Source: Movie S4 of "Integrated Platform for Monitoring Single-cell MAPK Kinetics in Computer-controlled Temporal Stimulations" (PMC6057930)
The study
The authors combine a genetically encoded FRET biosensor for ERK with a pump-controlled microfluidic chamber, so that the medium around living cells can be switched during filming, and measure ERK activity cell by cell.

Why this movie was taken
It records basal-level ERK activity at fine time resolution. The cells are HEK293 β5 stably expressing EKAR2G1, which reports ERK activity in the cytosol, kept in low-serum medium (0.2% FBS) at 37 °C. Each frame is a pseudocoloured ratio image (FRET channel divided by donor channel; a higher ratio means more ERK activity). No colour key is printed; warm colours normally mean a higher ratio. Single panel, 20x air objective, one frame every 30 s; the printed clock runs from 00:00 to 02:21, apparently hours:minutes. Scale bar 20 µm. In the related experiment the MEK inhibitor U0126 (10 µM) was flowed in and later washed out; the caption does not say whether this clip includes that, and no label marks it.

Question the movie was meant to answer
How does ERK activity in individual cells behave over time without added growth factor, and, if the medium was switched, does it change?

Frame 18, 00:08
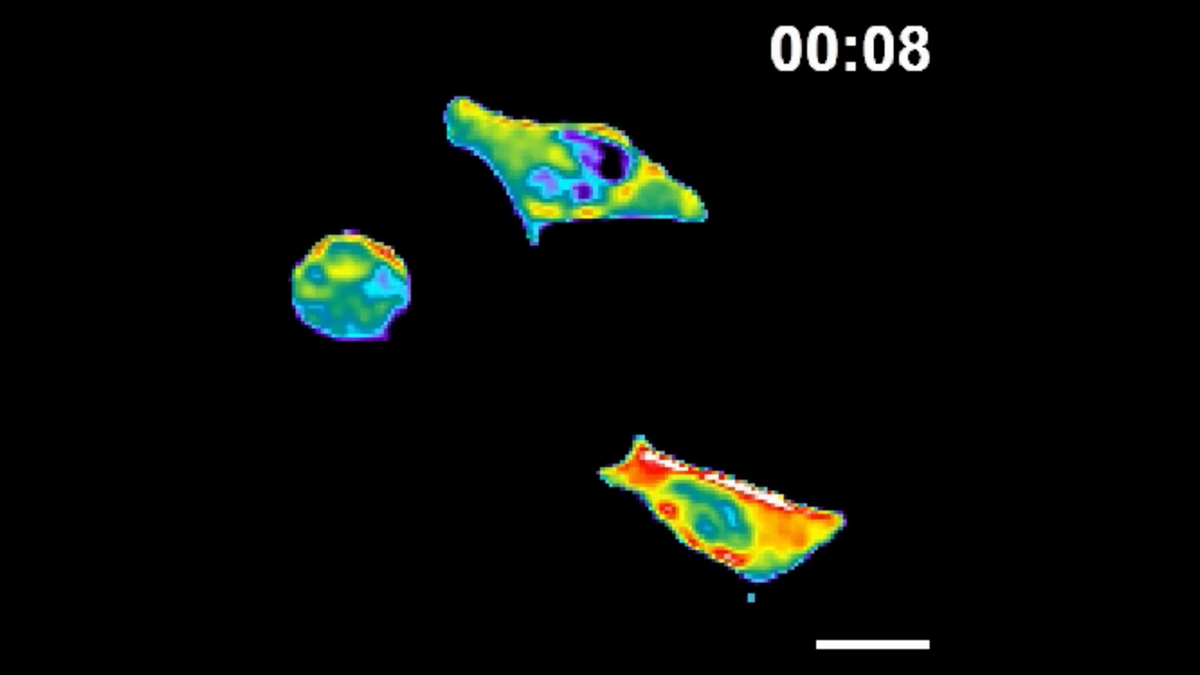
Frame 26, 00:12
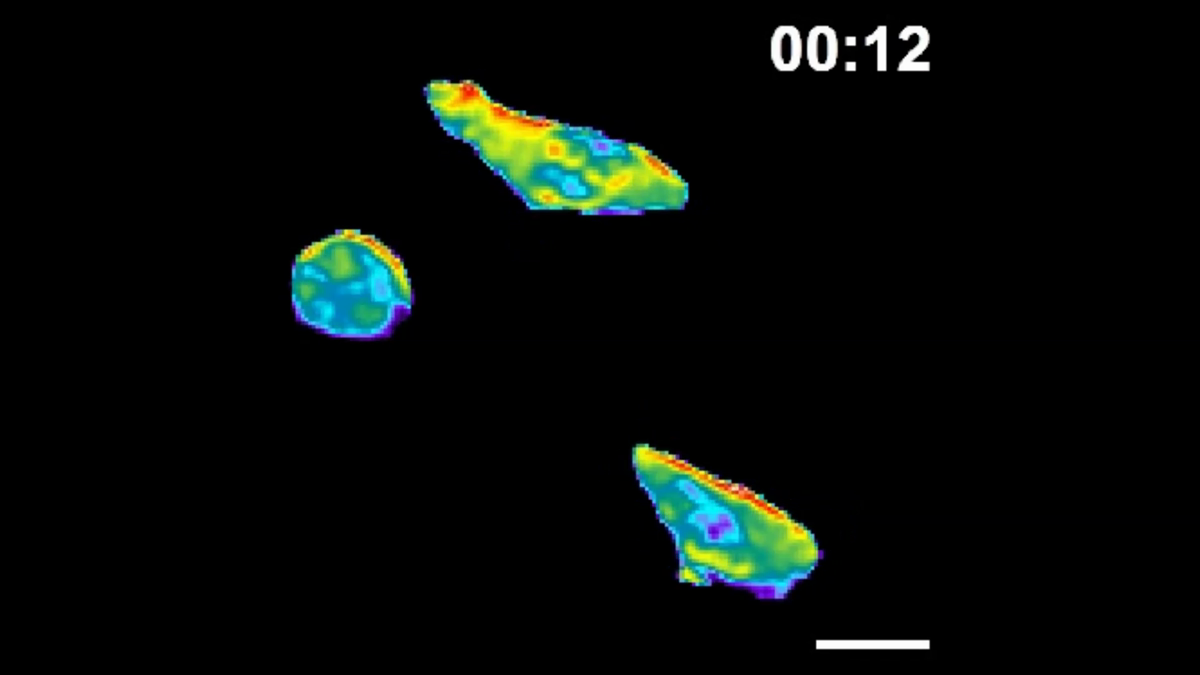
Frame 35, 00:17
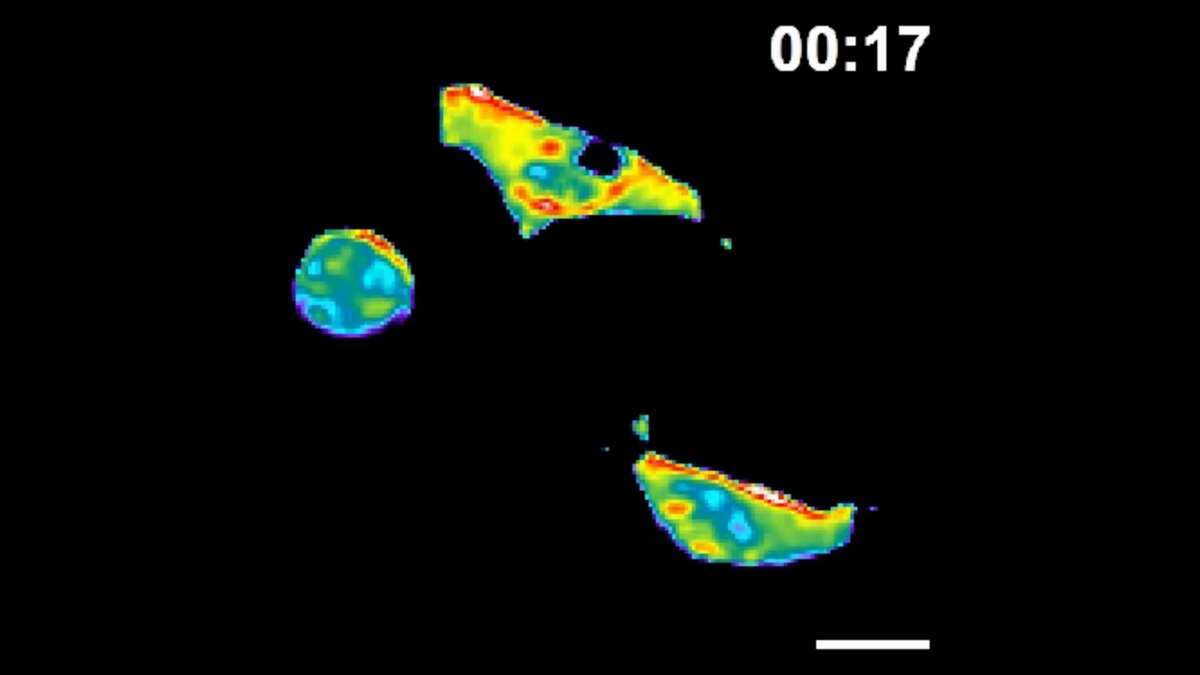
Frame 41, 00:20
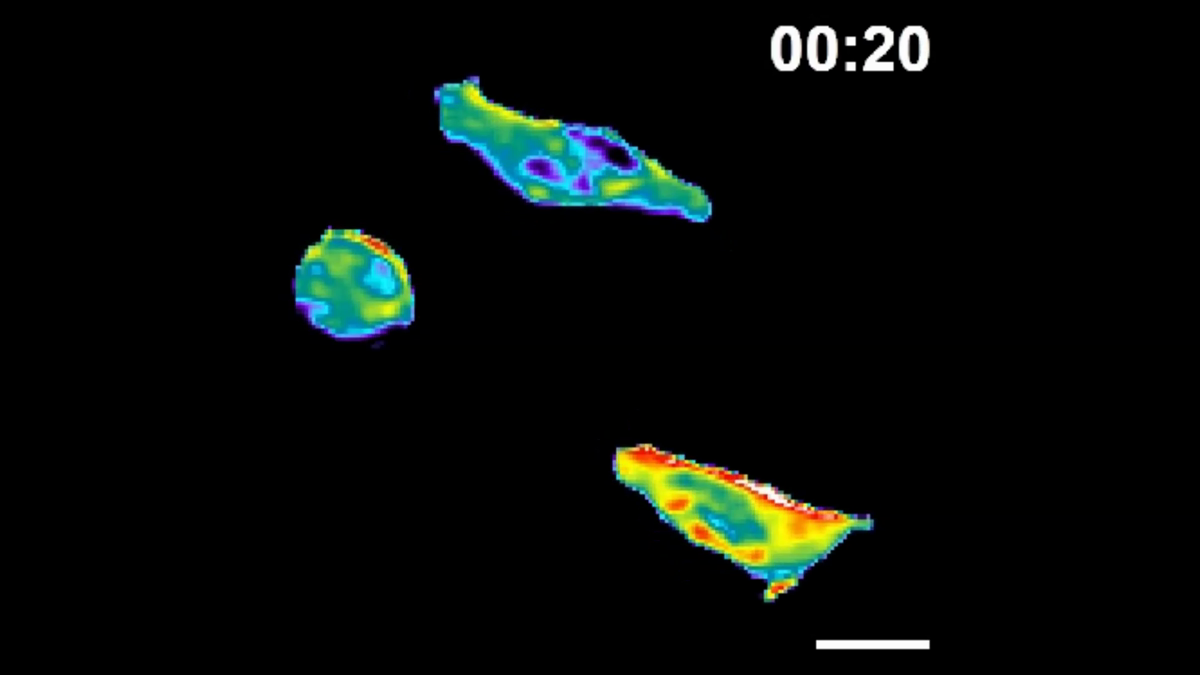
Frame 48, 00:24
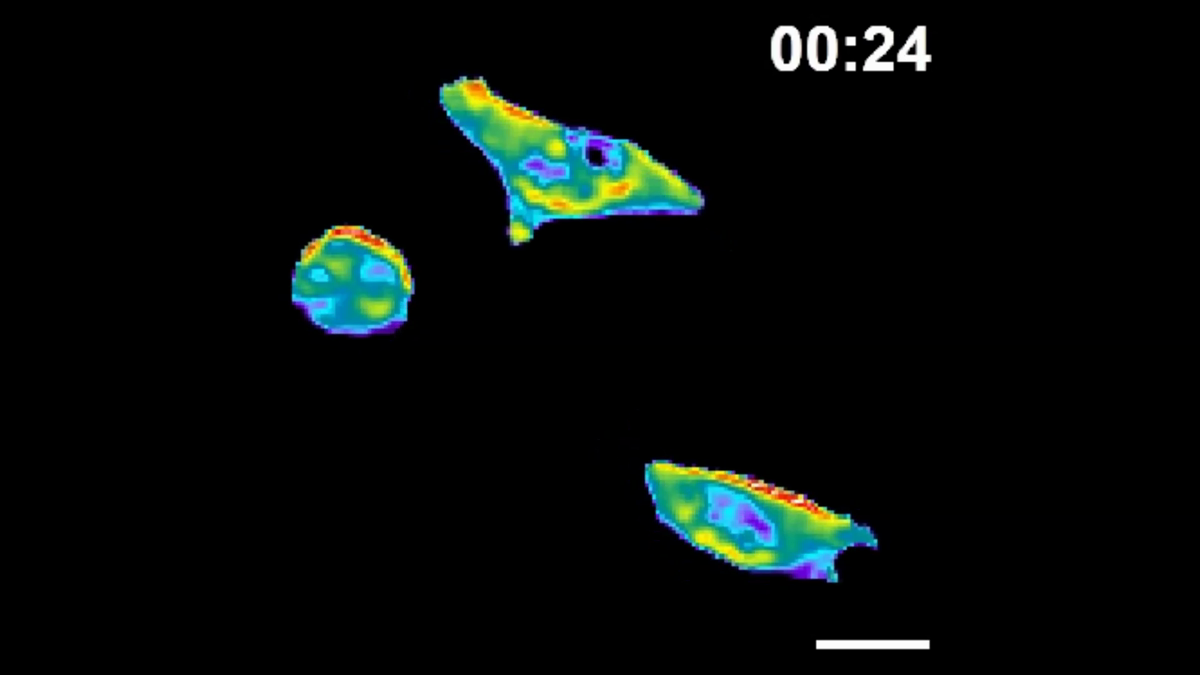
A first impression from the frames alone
Basal ERK pulses may follow an 11-14 minute timer that restarts in phase after washout. Frames: the lower cell's ratio peaks near 00:08, 00:19, 00:31 and 00:45, so its intervals are about 11, 12 and 14 min while pulse height declines. After an hour of silence under U0126 it peaks near 02:01 and more weakly near 02:13, again about 12 min apart. The upper body peaks near 02:00 and 02:15. Before the drug the upper body is less regular, with some peaks 11-12 min apart and others closer or further. Established: ERK-to-Raf/SOS negative feedback can give ERK a characteristic pulse or damped-oscillation timing. Inference: washout may reset both cells to one phase, after which they drift apart because their intrinsic intervals differ. This would be more specific than random basal noise. The sample is very small, and the second post-washout peak in the lower cell is modest.

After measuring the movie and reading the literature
Cells pulse again after drug washout
In this movie 2 of 3 cells give irregular bursts of ERK activity about 5 to 12 minutes apart, go quiet under a MEK inhibitor, fire together when it is washed out, and each fire once more 11 to 15 minutes later, which does not show that an inner timer was reset.

Two of the three cells pulse. In the bodies of both spread cells the ratio rises and falls repeatedly for 55 minutes, and U0126 cuts this variation about five- to six-fold where the display is not clipped. The round cell hardly takes part.

The test the claim needs, many washed-out cells with several later intervals each and a mock medium switch, cannot be run here: there is one washout and one second interval per cell. The tests that could be run do not support the reset.

The reader's lower-cell peak times are right, but peaks at 38.7 and 54.4 min were left out. With them, intervals in the two cells run from 5.2 to 11.5 min, mean 8.8; only 4 of 11 are 11 minutes or longer. Spacing is more even than a Poisson process but not than random pulses with a five-minute dead time (P=0.10). One cell of three, the lower, has an 11-minute autocorrelation that random pulses reach in 2-4% of simulations; the upper has none.

After washout both spread cells peak at 120-122 min and again near 133 (lower, weak) and 135 (upper). A shared first peak follows from a shared medium change. The correlation between cells afterwards is no higher than in many unrelated pre-drug windows (P=0.24). The upper cell's delay is longer than all six of its earlier intervals. One result also goes against the plainest alternative: two delays this long are unlikely if pulsing resumed at its old rate (P about 0.01), so a slower or rebound-shaped return is possible.

Figure 4B runs an hour past washout and its average peaks about every 13 minutes. That looks collective, but the average ripples more before the drug, and simulated averages of twelve unsynchronised cells give ripples of the same size and spacing. In Figure S3, brief EGF pulses synchronise cells yet give a single peak.

The paper reports the oscillation, its suppression and the washout overshoot, not a period or second peak. The nearest work I opened, PMC6220176, shows partly synchronised secondary ERK peaks after a common EGF stimulus; PMC9189677 ties oscillation to RAF and RSK2-SOS feedback. Only the inhibitor-release trigger would be new.

Seen: pulses, silencing, a shared rebound, one later pulse in 2 of 3 cells. Untested: timer, reset, feedback, flow. I favour ordinary pulsing with a shared rebound.

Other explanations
1. Phase-resetting damped oscillator after washout, about 14%. For: 2 of 2 pulsing cells re-pulse at 11-15 min; Fig. 4B average peaks near 66, 79, 94, 107, 117 min by eye, with several traces rising at 78-81. Against: simulated averages of 12 unsynchronised cells give ripples of 0.004-0.010 (median 0.006) with median spacing 14 min (5-95%: 9-24), covering the post-washout ripples of about 0.007-0.009 (amplitudes and dead time assumed); the pre-drug average ripples by about 0.013 without any reset; post-washout correlation is not above the window null (P=0.24); after 3 or 10 min EGF pulses the averages in Fig. S3 show one peak and no second.
2. Flow at the valve switch triggering the first pulse, a likely contributor. For: pump-on excites ERK with pulses decaying for about an hour or more (Fig. S2; text), which could also explain falling pulse height before the drug. Against: EGF at 0.25 ng/ml, also delivered by valve switching, gives no visible excitation in Fig. S3. No such pulse at +U0126, but MEK was then being blocked.
3. Protrusion-coupled pulses. For: lower-cell ratio follows area (r about 0.46-0.49). Against: upper 0.16 at zero lag; mask depends partly on ratio. 1 of 2 cells.
4. Imaging artefact. For: a bright top edge in 3 of 3 cells suggests misregistration; lower-cell ratio correlates with bottom-minus-top contrast (-0.71 for top minus bottom) and vertical position (-0.57). Against: bottom edge follows the interior (r 0.91-0.96), fixed region agrees in most peaks, cells differ at the same time, and U0126 suppresses it. Under 5% for the pulses themselves.

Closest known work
Nearest opened: PMC6220176. Same: a common stimulus (EGF) gives a large first ERK response, then partially synchronised secondary peaks at a frequency set by a refractory period; a short stimulus gives one pulse. Differs: EGF not inhibitor release, MCF7, other reporter. Left as new: only that release from MEK inhibition without growth factor might do the same, which is unproven here.
PMC6057930 (opened; source): same data; pulses, silencing and washout overshoot reported, timing and reset not.
PMC9189677 (opened): damped or oscillatory ERK after low EGF or bFGF and optoFGFR; RSK2, CRAF or ERK2 knockdown reduces oscillation. No washout found in passages read.
PMC4670727 (opened by keyword): oscillatory single-cell EKAR2G after growth factor in a similar device; no inhibitor washout in passages read.
PMC5206726 (abstract only): feedback model with periods of 1 h or longer.
Searches on inhibitor washout and ERK pulses returned only the source as a direct match; open literature only.

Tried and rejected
11-14 min timer in both spread cells: rejected, 4 of 11 intervals at 11 min or more and only the lower cell with matching autocorrelation. Phase locking before drug: none (r=-0.12). Synchrony after washout: not above window null (P=0.24). Fig. 4B average as proof of collective oscillation: rejected, unsynchronised simulation gives the same ripple. EGF movies and Figs 2, S3 as reset tests: no collective second peak after brief stimuli, but a different stimulus and about 2 min sampling. Lower-cell spikes near 83, 91 and 107 min: coincide with one-frame drops of mask area, so segmentation errors. Pure focus or edge artefact: rejected. Matching movie cells to single Fig. 4B traces: not reliable by eye.

